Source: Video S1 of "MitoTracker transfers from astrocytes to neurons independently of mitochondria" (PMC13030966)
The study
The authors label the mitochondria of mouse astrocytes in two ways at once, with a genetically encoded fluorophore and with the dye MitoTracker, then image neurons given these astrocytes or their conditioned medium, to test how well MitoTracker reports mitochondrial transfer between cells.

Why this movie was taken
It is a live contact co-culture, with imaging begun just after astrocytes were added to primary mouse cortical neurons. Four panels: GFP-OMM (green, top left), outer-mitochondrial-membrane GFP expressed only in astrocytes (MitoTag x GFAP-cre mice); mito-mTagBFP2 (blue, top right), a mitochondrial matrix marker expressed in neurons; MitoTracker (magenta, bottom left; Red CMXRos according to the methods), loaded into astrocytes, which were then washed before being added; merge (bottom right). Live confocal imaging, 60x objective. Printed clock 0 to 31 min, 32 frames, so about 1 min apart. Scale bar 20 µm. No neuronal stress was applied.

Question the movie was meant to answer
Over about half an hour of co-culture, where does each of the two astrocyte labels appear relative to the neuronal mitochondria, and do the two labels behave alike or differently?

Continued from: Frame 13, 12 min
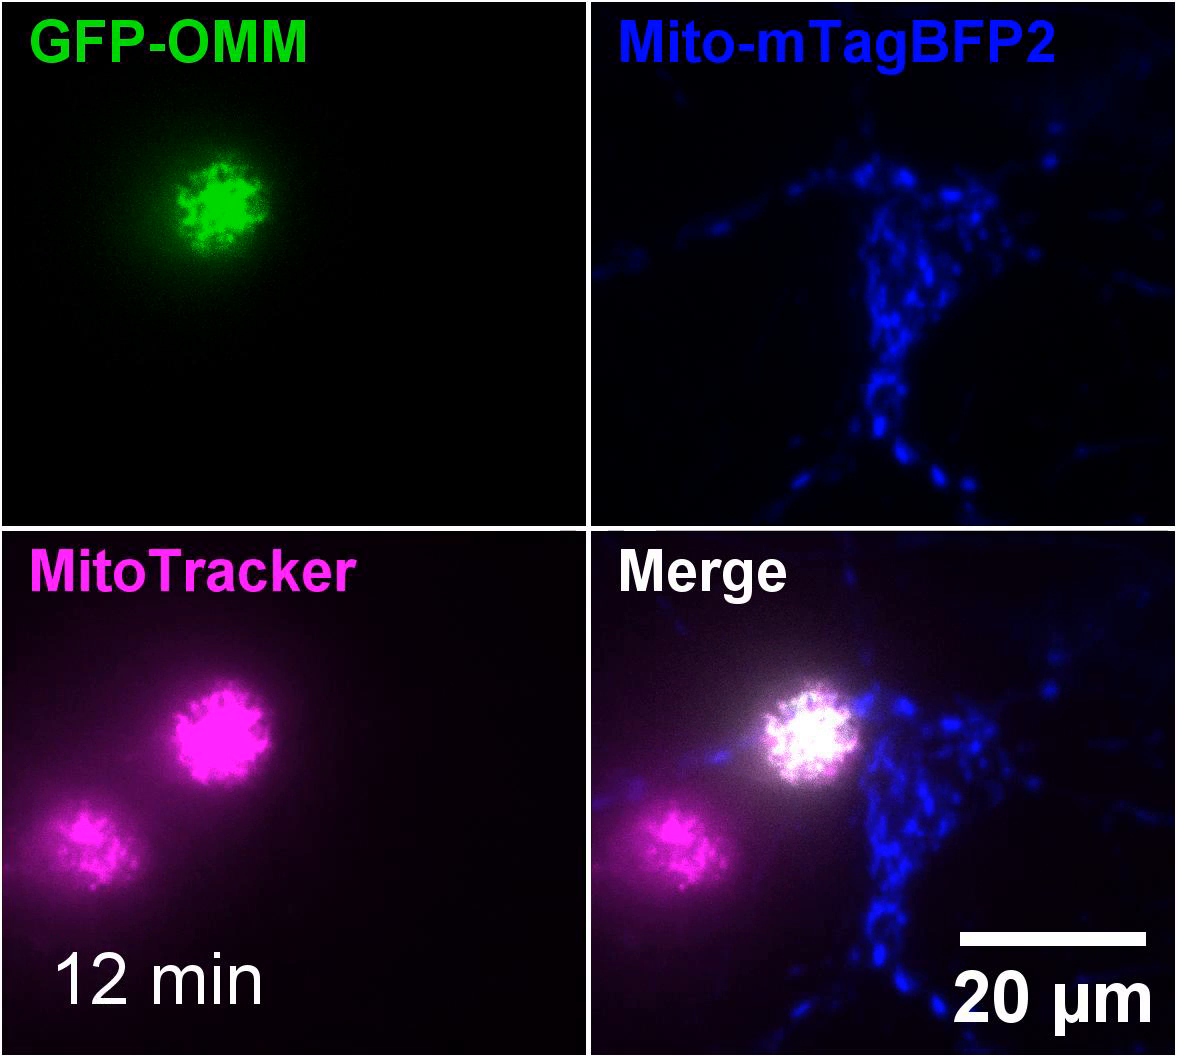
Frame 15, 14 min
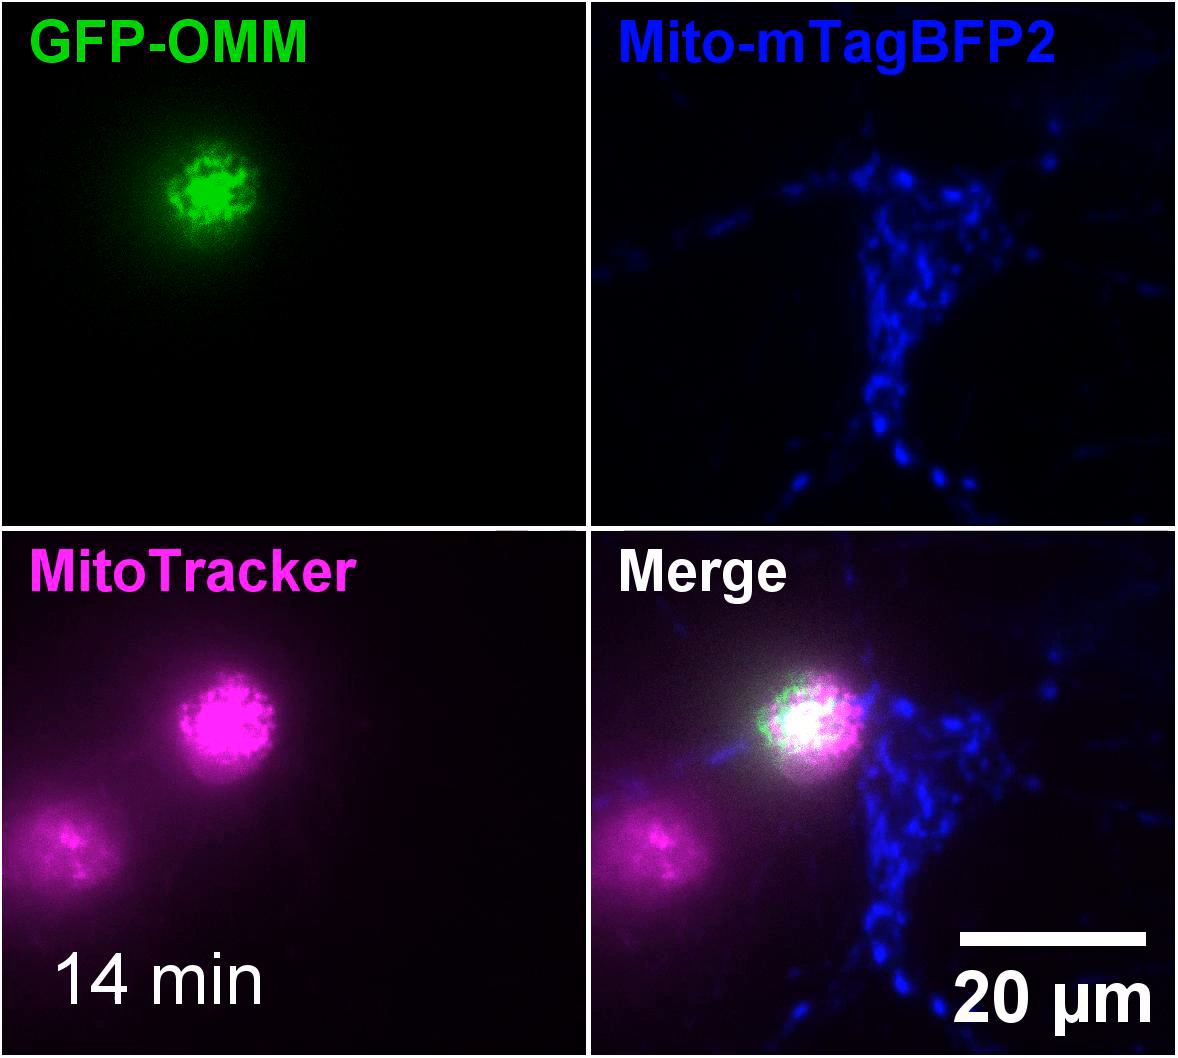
The neuron's own mitochondria are beginning to show a trace of MitoTracker without GFP-OMM. At 13 and 14 min very faint dye texture follows the mTagBFP2-marked network in the soma, and separate spots sit on marked organelles at and past the fork of the thick process. The signal is only a few grey levels above background. mTagBFP2 is fading steadily, so bleed-through is unlikely. Dye appearing on scattered resident organelles, some 25 µm or more from the loaded cells, fits free dye drawn in by membrane potential better than arrival of whole astrocyte mitochondria, which should bring both labels. The dye could come from the loaded cells or from carry-over in the medium.

Both loaded cells remain round and mobile, and each shows a smooth MitoTracker glow beside its granular mitochondria. A faint GFP-OMM glow accompanies the astrocyte's, and the section changed in both cells, so defocus is the likelier cause than dye released by depolarising mitochondria. The second cell moves about 2–3 µm away from the neuron. The astrocyte's GFP-OMM lies about 1.5–2 µm off its MitoTracker at 14 min, probably because the loose cell moved between exposures.

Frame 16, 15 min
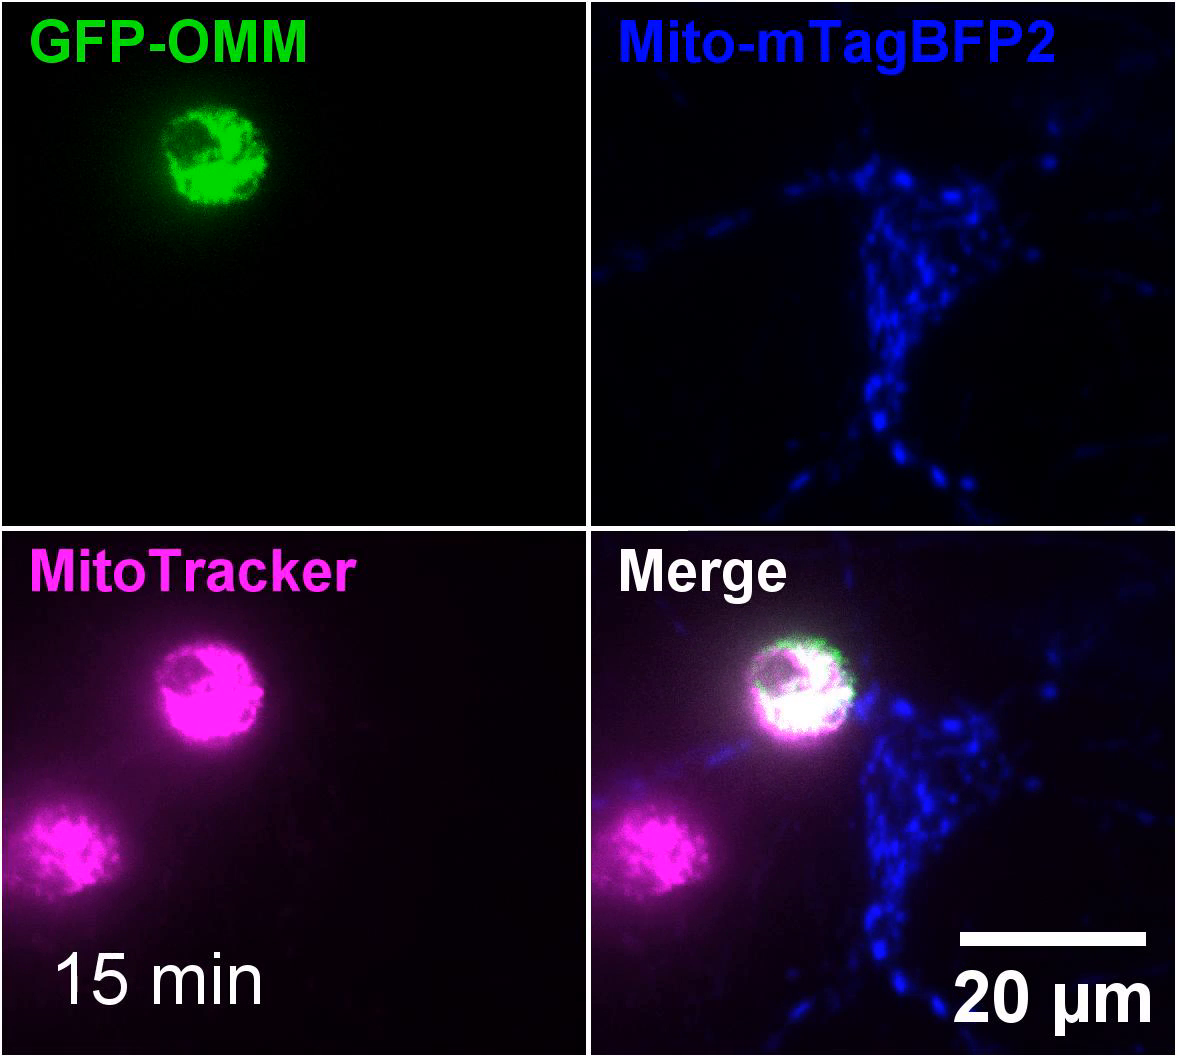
The neuron's mitochondria keep gaining faint MitoTracker, still without GFP-OMM. At 15 min the dye texture follows the mTagBFP2 pattern in the soma more closely than at 14 min and remains on organelles at and past the fork of the thick process. This persistence makes noise unlikely and fits free dye being concentrated by polarised mitochondria. The finer look of the soma at this moment suggests a small focus change, which may help the pattern show, but mTagBFP2 does not brighten with it.

The astrocyte still holds MitoTracker in its mitochondria: within a minute the smooth margin is gone, and the dense mitochondria again surround a dim, probably nuclear region in both labels. The second cell likewise regains granular mitochondria in place. Such rapid, shared recovery supports defocus as the cause of the earlier glow, because released dye would not be expected to return to the mitochondria of both cells so quickly.

The astrocyte remains round and loosely held, shifting about 4 µm across the neurite while still overlapping it at one edge. Its GFP-OMM is again offset from MitoTracker, by about 1.5 µm, but in a different direction, supporting movement between exposures over separation of the labels.

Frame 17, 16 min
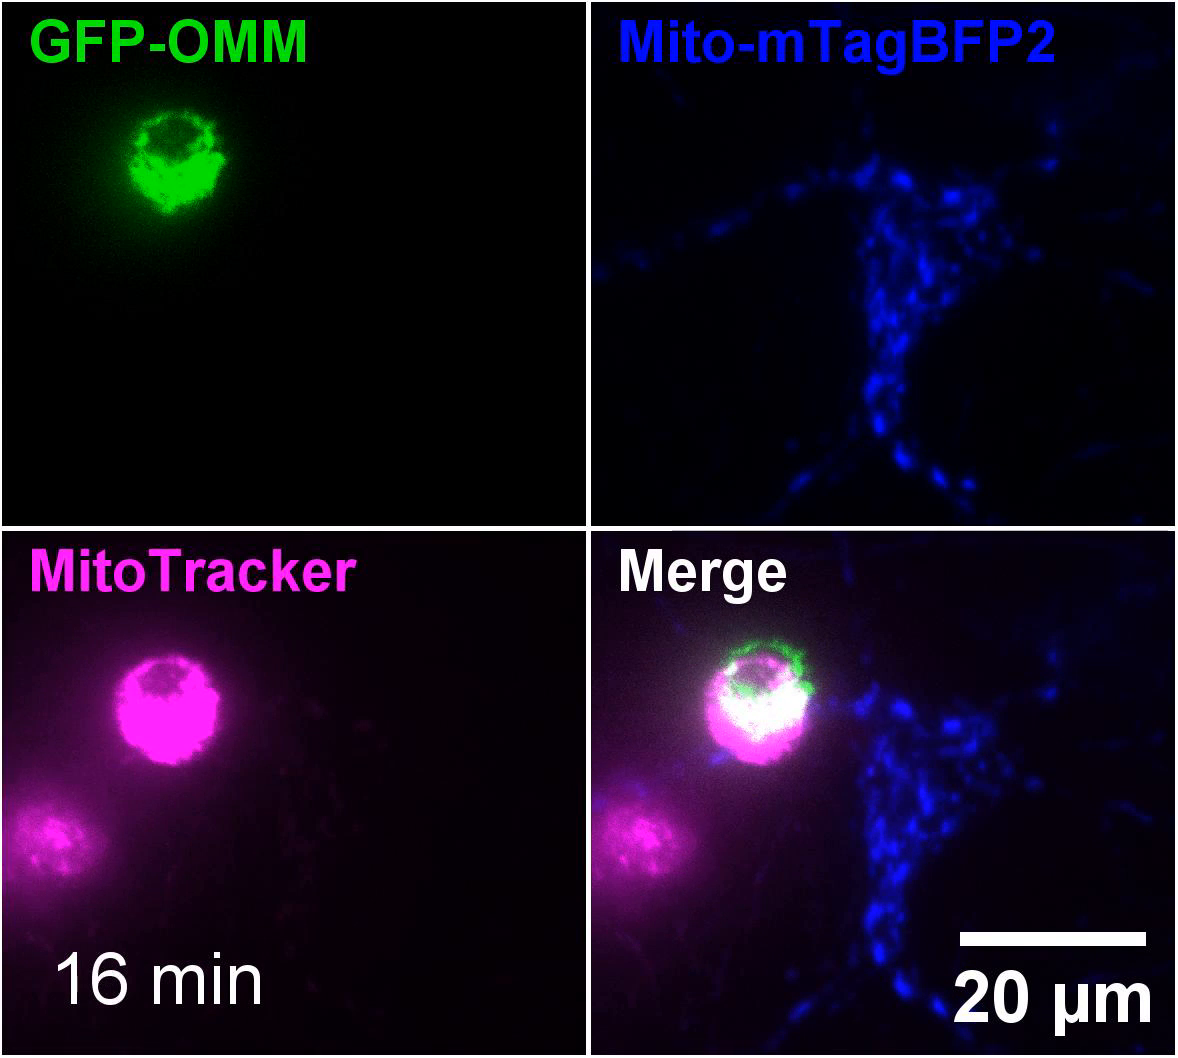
The neuron's mitochondria now carry MitoTracker clearly enough to follow organelle by organelle, and GFP-OMM is still absent from them. Nearly every dye spot in the neuron lines up with an mTagBFP2-marked mitochondrion: near the top of the soma, along its side, down the thick process and on the organelles past its fork, about 35 µm from the astrocyte. The signal nearly doubles from 15 to 16 min but remains very faint. Bleed-through from mTagBFP2 is unlikely, as that label is slowly fading.

Uptake spread over the neuron's existing network is what free dye would produce as membrane potential concentrates it; whole transferred organelles should carry GFP-OMM. The dye could come from the loaded cells or from carry-over in the medium.

Meanwhile the still-round astrocyte moves about 4–5 µm away from the soma, leaving no visible GFP-OMM behind. Its two labels sit about 2 µm apart, but the dim region is displaced too, so the cell probably moved between exposures. The second cell blurs, probably leaving focus.

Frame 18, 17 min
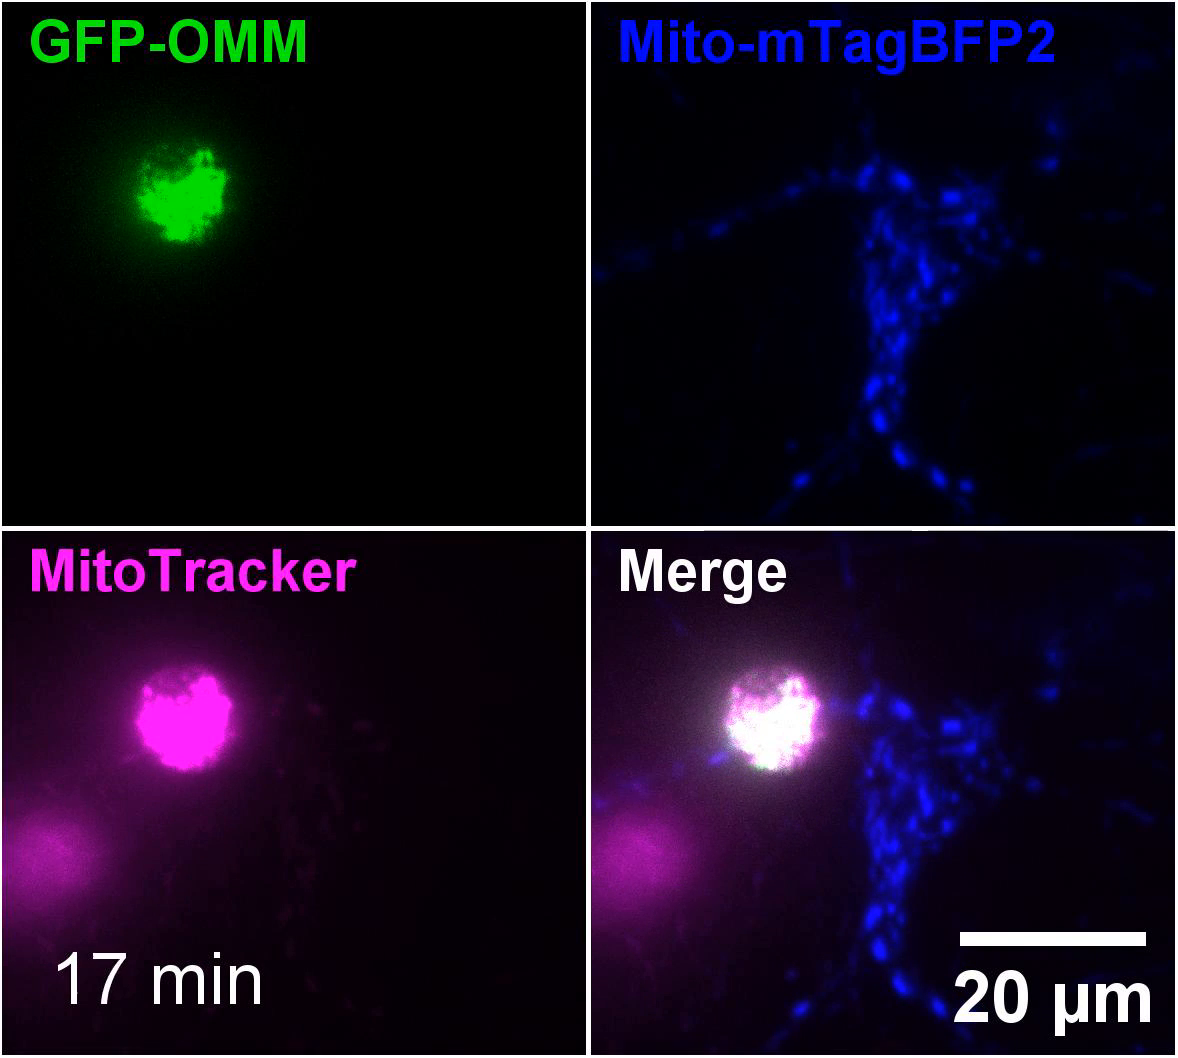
The neuron's mitochondria still hold the faint MitoTracker seen at 16 min. Dim dye spots persist at the same mTagBFP2-marked organelles near the top of the soma, along its side and down the thick process, while the neuron barely moves. This fits free dye being concentrated by membrane potential and partly retained by thiol binding. The signal is only about a fifth stronger after one minute, still close to background, so no reliable uptake rate can be read from it, and its source remains open. No GFP-OMM appears at these sites.

The astrocyte, still round and loosely held, shifts about 2–3 µm back toward the neurite. Its GFP-OMM and MitoTracker again share nearly one outline, supporting motion between exposures as the cause of the 2 µm offset at 16 min. Its dim region shrinks to a small notch, probably because the cell rolled or changed height.

The second cell loses all granular detail and becomes a smooth haze, which fits its leaving focus and is no evidence of dye release.

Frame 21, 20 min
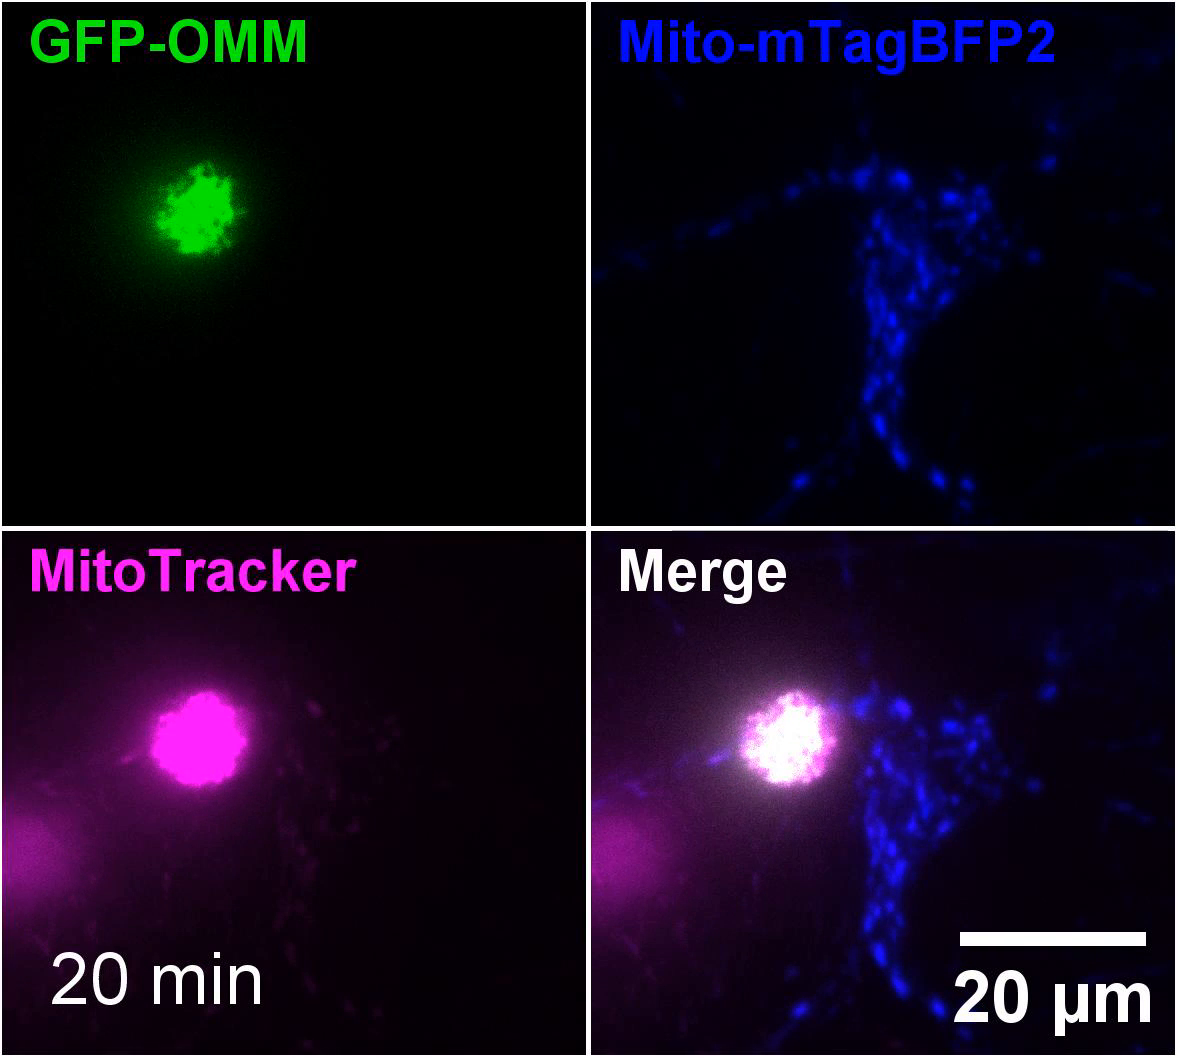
The neuron's mitochondria continue to gain MitoTracker without visible GFP-OMM. The dye pattern becomes gradually clearer from 17 to 20 min, matching mTagBFP2-marked mitochondria at the top of the soma, along its side, down the thick process and past its fork, about 25–35 µm from the astrocyte. One mitochondrion in the neurite just beside the astrocyte also brightens. mTagBFP2 fades slightly over the same minutes, so bleed-through is an unlikely cause. Such gradual staining of resident organelles fits free dye drawn in by membrane potential; whole-organelle transfer should add discrete puncta carrying both labels. The dye's source remains unresolved. Faint dye streaks also lie between the neurite and the thick process without mTagBFP2, possibly mitochondria of unmarked neighbours.

The astrocyte stays round and drifts about 2–3 µm, mainly toward the soma. Its GFP-OMM section looks slightly smaller than its MitoTracker at 20 min, but saturation or slight motion could explain that margin.

The second cell briefly regains granular mitochondria at 19 min and blurs again by 20 min, confirming that its smooth haze was largely defocus.

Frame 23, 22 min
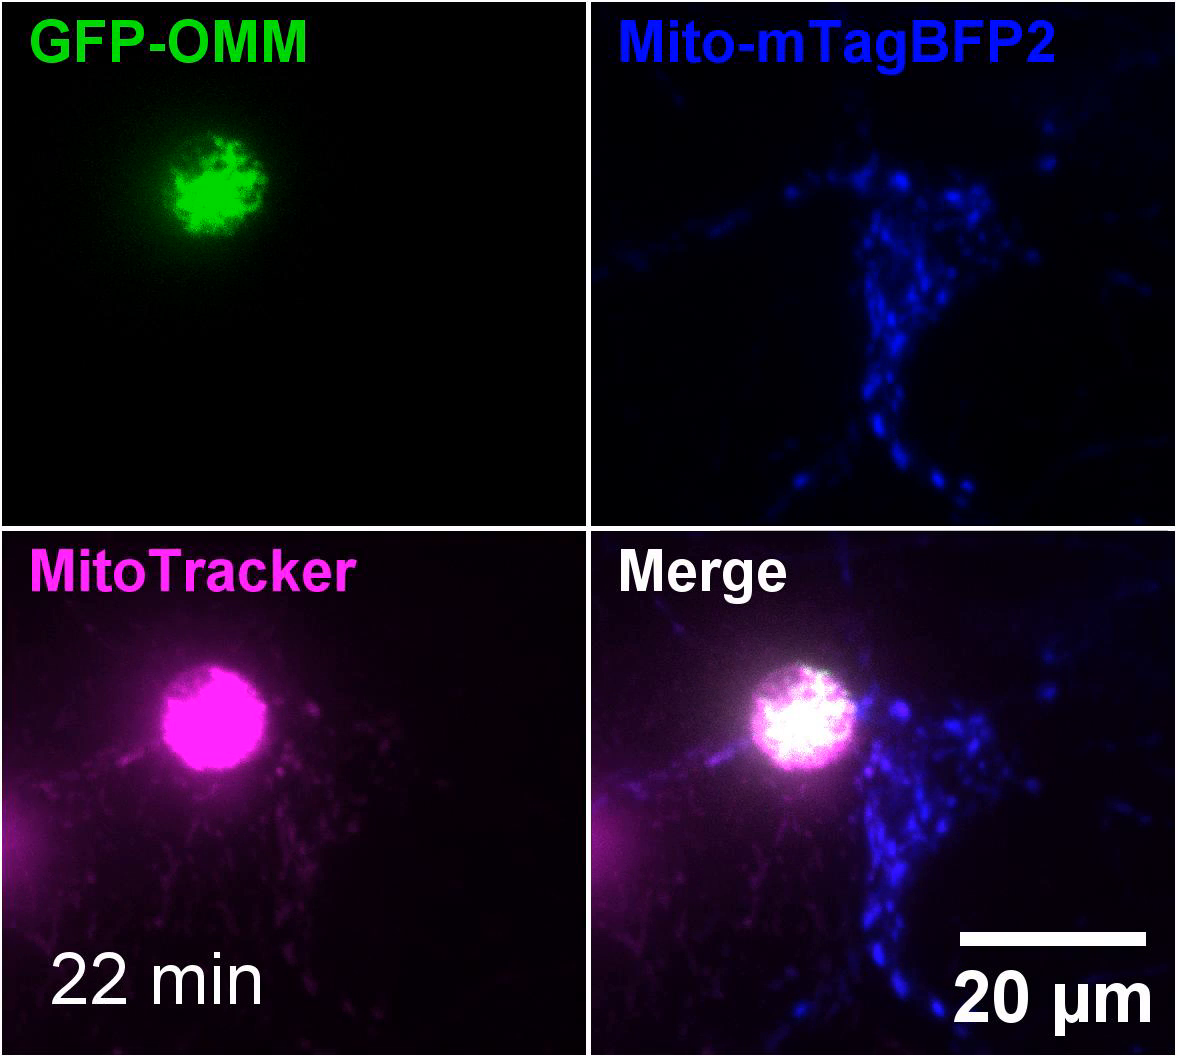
MitoTracker is now staining mitochondria well beyond the marked neuron, as expected of free dye entering any polarised mitochondrion. Fine dye-positive threads and dots become clear below the astrocyte, between the neurite and the thick process, with no mTagBFP2 match. They are probably mitochondria in neighbouring cells or neurites that do not express the neuronal marker. No GFP-OMM appears among them.

The neuron's own mitochondria also gain dye in the soma, along the neurite and down the thick process, although their mTagBFP2 is unchanged or slightly dimmer. Most of the gain comes between 21 and 22 min, so a small focus change and less haze from the second cell, which is leaving the field, may exaggerate its speed. Staining is weaker on the far side of the soma, suggesting a source on the donor side, but carry-over dye remains possible.

The astrocyte stays round as it shifts about 3 µm to the soma's edge. A dim notch reopens in both labels, so its mitochondria still carry both.

